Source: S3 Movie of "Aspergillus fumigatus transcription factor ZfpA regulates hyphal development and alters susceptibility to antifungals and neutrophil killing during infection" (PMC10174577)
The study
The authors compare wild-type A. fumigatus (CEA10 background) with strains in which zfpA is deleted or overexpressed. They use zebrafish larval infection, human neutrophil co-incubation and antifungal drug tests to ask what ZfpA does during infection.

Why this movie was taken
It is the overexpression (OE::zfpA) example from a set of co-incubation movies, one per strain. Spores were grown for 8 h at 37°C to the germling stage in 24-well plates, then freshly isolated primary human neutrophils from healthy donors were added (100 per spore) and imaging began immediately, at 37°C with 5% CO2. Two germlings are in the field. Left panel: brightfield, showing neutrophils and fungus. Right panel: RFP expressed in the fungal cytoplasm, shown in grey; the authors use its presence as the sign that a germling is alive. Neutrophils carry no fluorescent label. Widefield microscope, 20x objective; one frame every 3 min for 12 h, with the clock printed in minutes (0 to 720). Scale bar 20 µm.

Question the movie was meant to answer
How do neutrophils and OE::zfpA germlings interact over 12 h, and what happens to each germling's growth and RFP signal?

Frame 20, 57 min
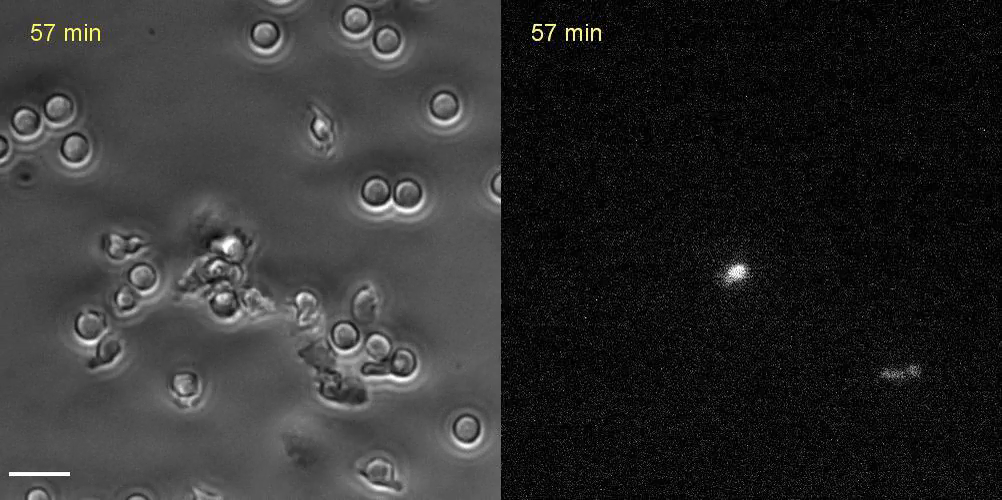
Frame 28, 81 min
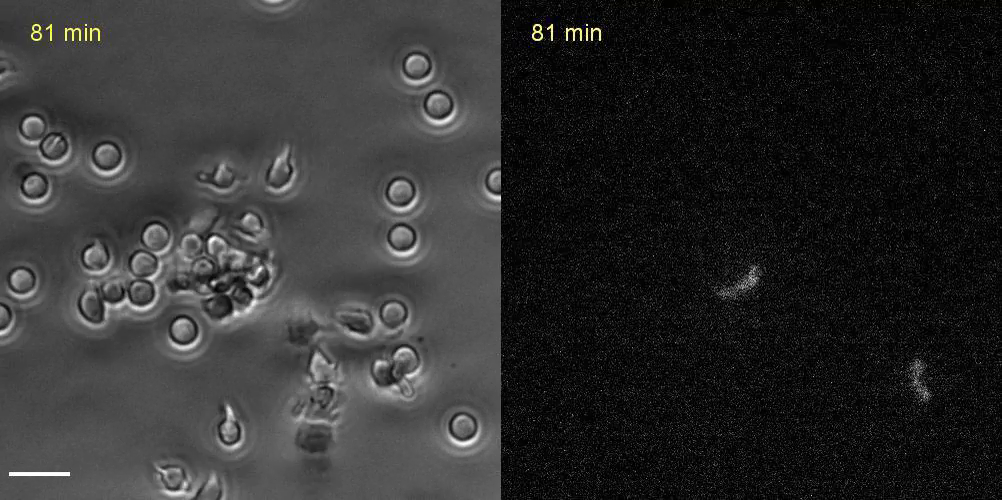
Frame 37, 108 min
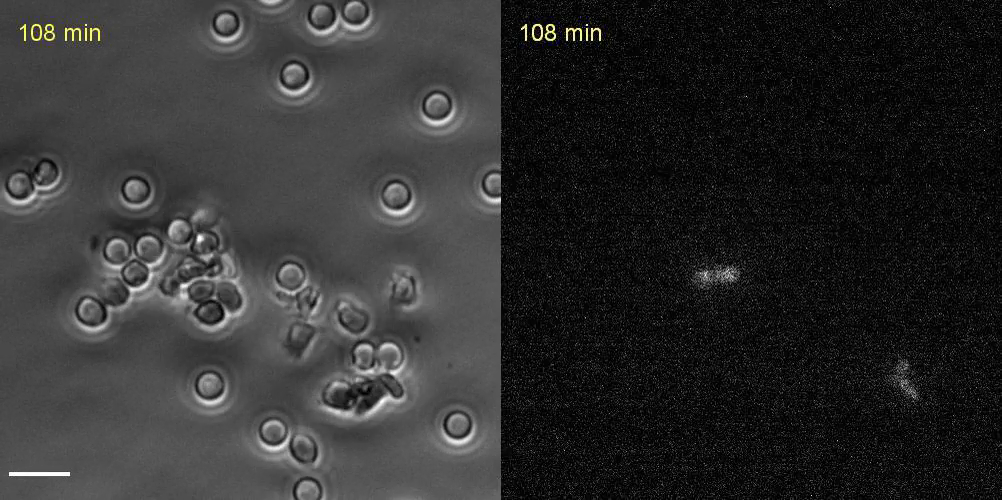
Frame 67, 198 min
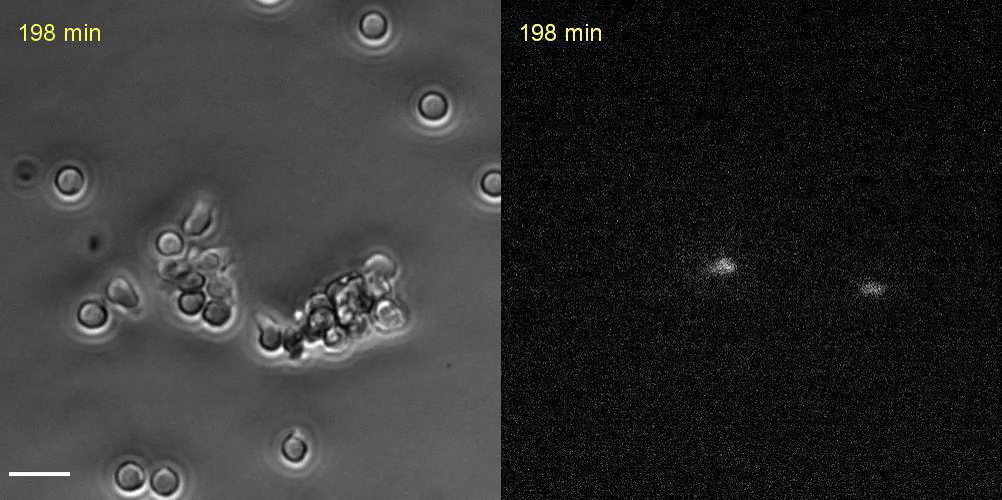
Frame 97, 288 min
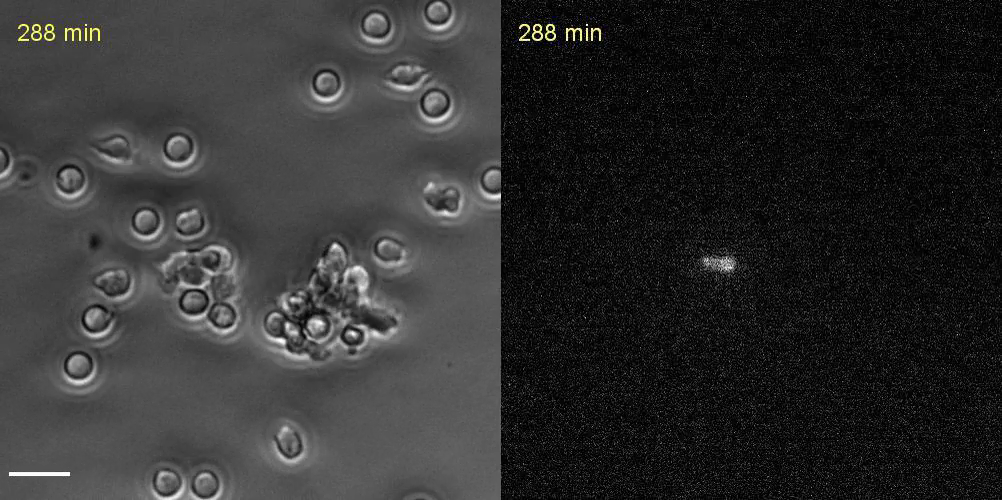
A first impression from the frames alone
The second germling loses RFP in two steps, and the collapse of its L shape cannot be tilt alone. Seen: an L of about 20-25 µm at 168-174 min becomes one compact spot by 177-183 min, then a dim short oval with about half the RFP. That remainder holds until about 210 min and is gone by 222 min. A single rod can look like a spot when seen end-on, but a rigid L has no viewing direction in which both arms become a spot. Inference: one arm was emptied, broken off, folded or moved far out of focus before the rest died. Septa sealing one compartment from another would explain the plateau. ZfpA overexpression is reported to raise septation in other work, which makes this relevant, but no septum is visible.

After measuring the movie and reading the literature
One fungal germling loses its signal in two stages
In one Aspergillus germling held in a neutrophil swarm, about half of the red signal and of the visible length went within about 6-13 minutes, and the rest stayed for about 25-30 minutes before it faded too.

Untested first: this movie has no septum dye, leak dye or z-stack, so the cause of the two-stage loss cannot be shown. Among the neutrophil movies it is 1 of 3 deaths.

What is seen is solid for that one germling. By about 110-140 min it is a small Y with an unbranched main arm and two shorter branches. At 174 min the branches are blurred and dim; at 177 min a spot with haze; afterwards a short rod. RFP settles near half (59.3 to 29.6 units) and length falls from 19-20 to 9-13 um. A two-step curve fits better than one fade (AIC 99 against 116 and 119), and no comparable fall occurs in 125 control windows. The neighbour is stable. The rod is about the size of the main arm, though slightly dimmer, and the plateau drifts upward, so 'half' is approximate and 'plateau' is not perfectly flat.

The reader's geometric argument needs correcting. The same germling became a spot at 84-87 min and recovered, and end-on views brighten it 1.6-fold. Persistence over 9-11 frames and the wide-aperture loss carry the case, not the spot.

The likeliest cause is local emptying of the branched end with a seal sparing the main arm. Caspofungin movies of the WT and delta-zfpA germlings show that pattern clearly, but with a drug. A septum-like line appears in one OE germling at a somewhat larger size. Two adhering germlings, as in S1, or a break at the junction, remain possible.

Other deaths: the S1 germling drops from 79 to 18 to about 8 units in three frames, with a faint residue for a frame or two. The S2 germling falls gradually, but pauses at 22, 26 and 20 units for about 6 min, and one lobe outlasts the other. So uneven loss is not clearly unique to S3; only the long duration is. No ZfpA effect can be claimed.

The paper logs one loss at 225 min and scores final disappearance, so Fig 3B cannot show partial loss; Fig 4 does not bear on it. It does propose that septa protect compartments. Septum-limited drug damage is known, as is faster neutrophil killing of branched hyphae. What is left as new is a single example in a neutrophil swarm, of modest interest. Septum dye, leak dye and z-stacks across many germlings would decide it.

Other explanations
(a) Two germlings stuck end to end, one dying first, about 20%. For: a touching WT pair in S1 separates at about frame 12 and one dies alone; junction dips. Against: G2 looks like one continuous sinuous rod at 0-60 min and stays together about 58 frames. Not excluded.
(b) Break at the junction, about 15%. For: the swarm turns the germling strongly between frames 58 and 62. Against: no second RFP object in frames 60-79 (other maxima 11-16, same as before the event); but a leaking fragment would be invisible.
(c) Branches still RFP-positive but out of focus, about 7%. For: branches are blurred at frame 59; the plateau drifts. Against: flux within 100 px falls from 90.6±7.6 to 32.9±2.4 with no extra halo beyond 50 px, for 9-11 frames. A z-stack is needed to exclude it fully.
(d) Lamp, bleaching or display change: rejected by the neighbour.
(e) One graded leak from the whole cell, with orientation noise, about 8%. Against: AIC worse by 17-20 and the halved length; those fits assume independent errors, although orientation noise is correlated.

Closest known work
Nearest opened: PMC5261818 (passages). Human neutrophils kill A. fumigatus hyphae, scored by loss of cytoplasmic EGFP; the most branched, thinnest hyphae go first. Same: neutrophils, cytoplasmic signal, branched hyphae first. Differs: it compares different hyphae in channels; I found no stepwise loss within one germling there.
PMC8376064 (passages): septa confine echinocandin damage, dead compartments in living microcolonies; damage spreads without septa. Drug, not neutrophils.
PMC11069582 (passages): tip lysis contained by plugged septal pores; ZfpA raises septation. Drug, not neutrophils.
Not opened, abstracts only: PMC5345055 and PMC5745230 (Woronin bodies seal septal pores); PMC13321839 (ZfpA and tip lysis).
Left as new: one example of stepwise signal loss in a small germling inside a neutrophil swarm. Seven searches of titles and abstracts found none, which is weak evidence of absence.

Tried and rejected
Rejected: the compact spot as evidence (reversible at 84-87 min); lamp or bleaching; a visible RFP fragment elsewhere; single-fade models. Failed or limited: finding a septum or emptied branch in brightfield, as the swarm is too dense. The fixed-aperture trace for S1 jumps to the surviving germling after about frame 23 and the S2 trace keeps a background offset of about 25-30, so S1 and S2 are judged mainly from checks. A strain comparison is not possible with one death per strain.

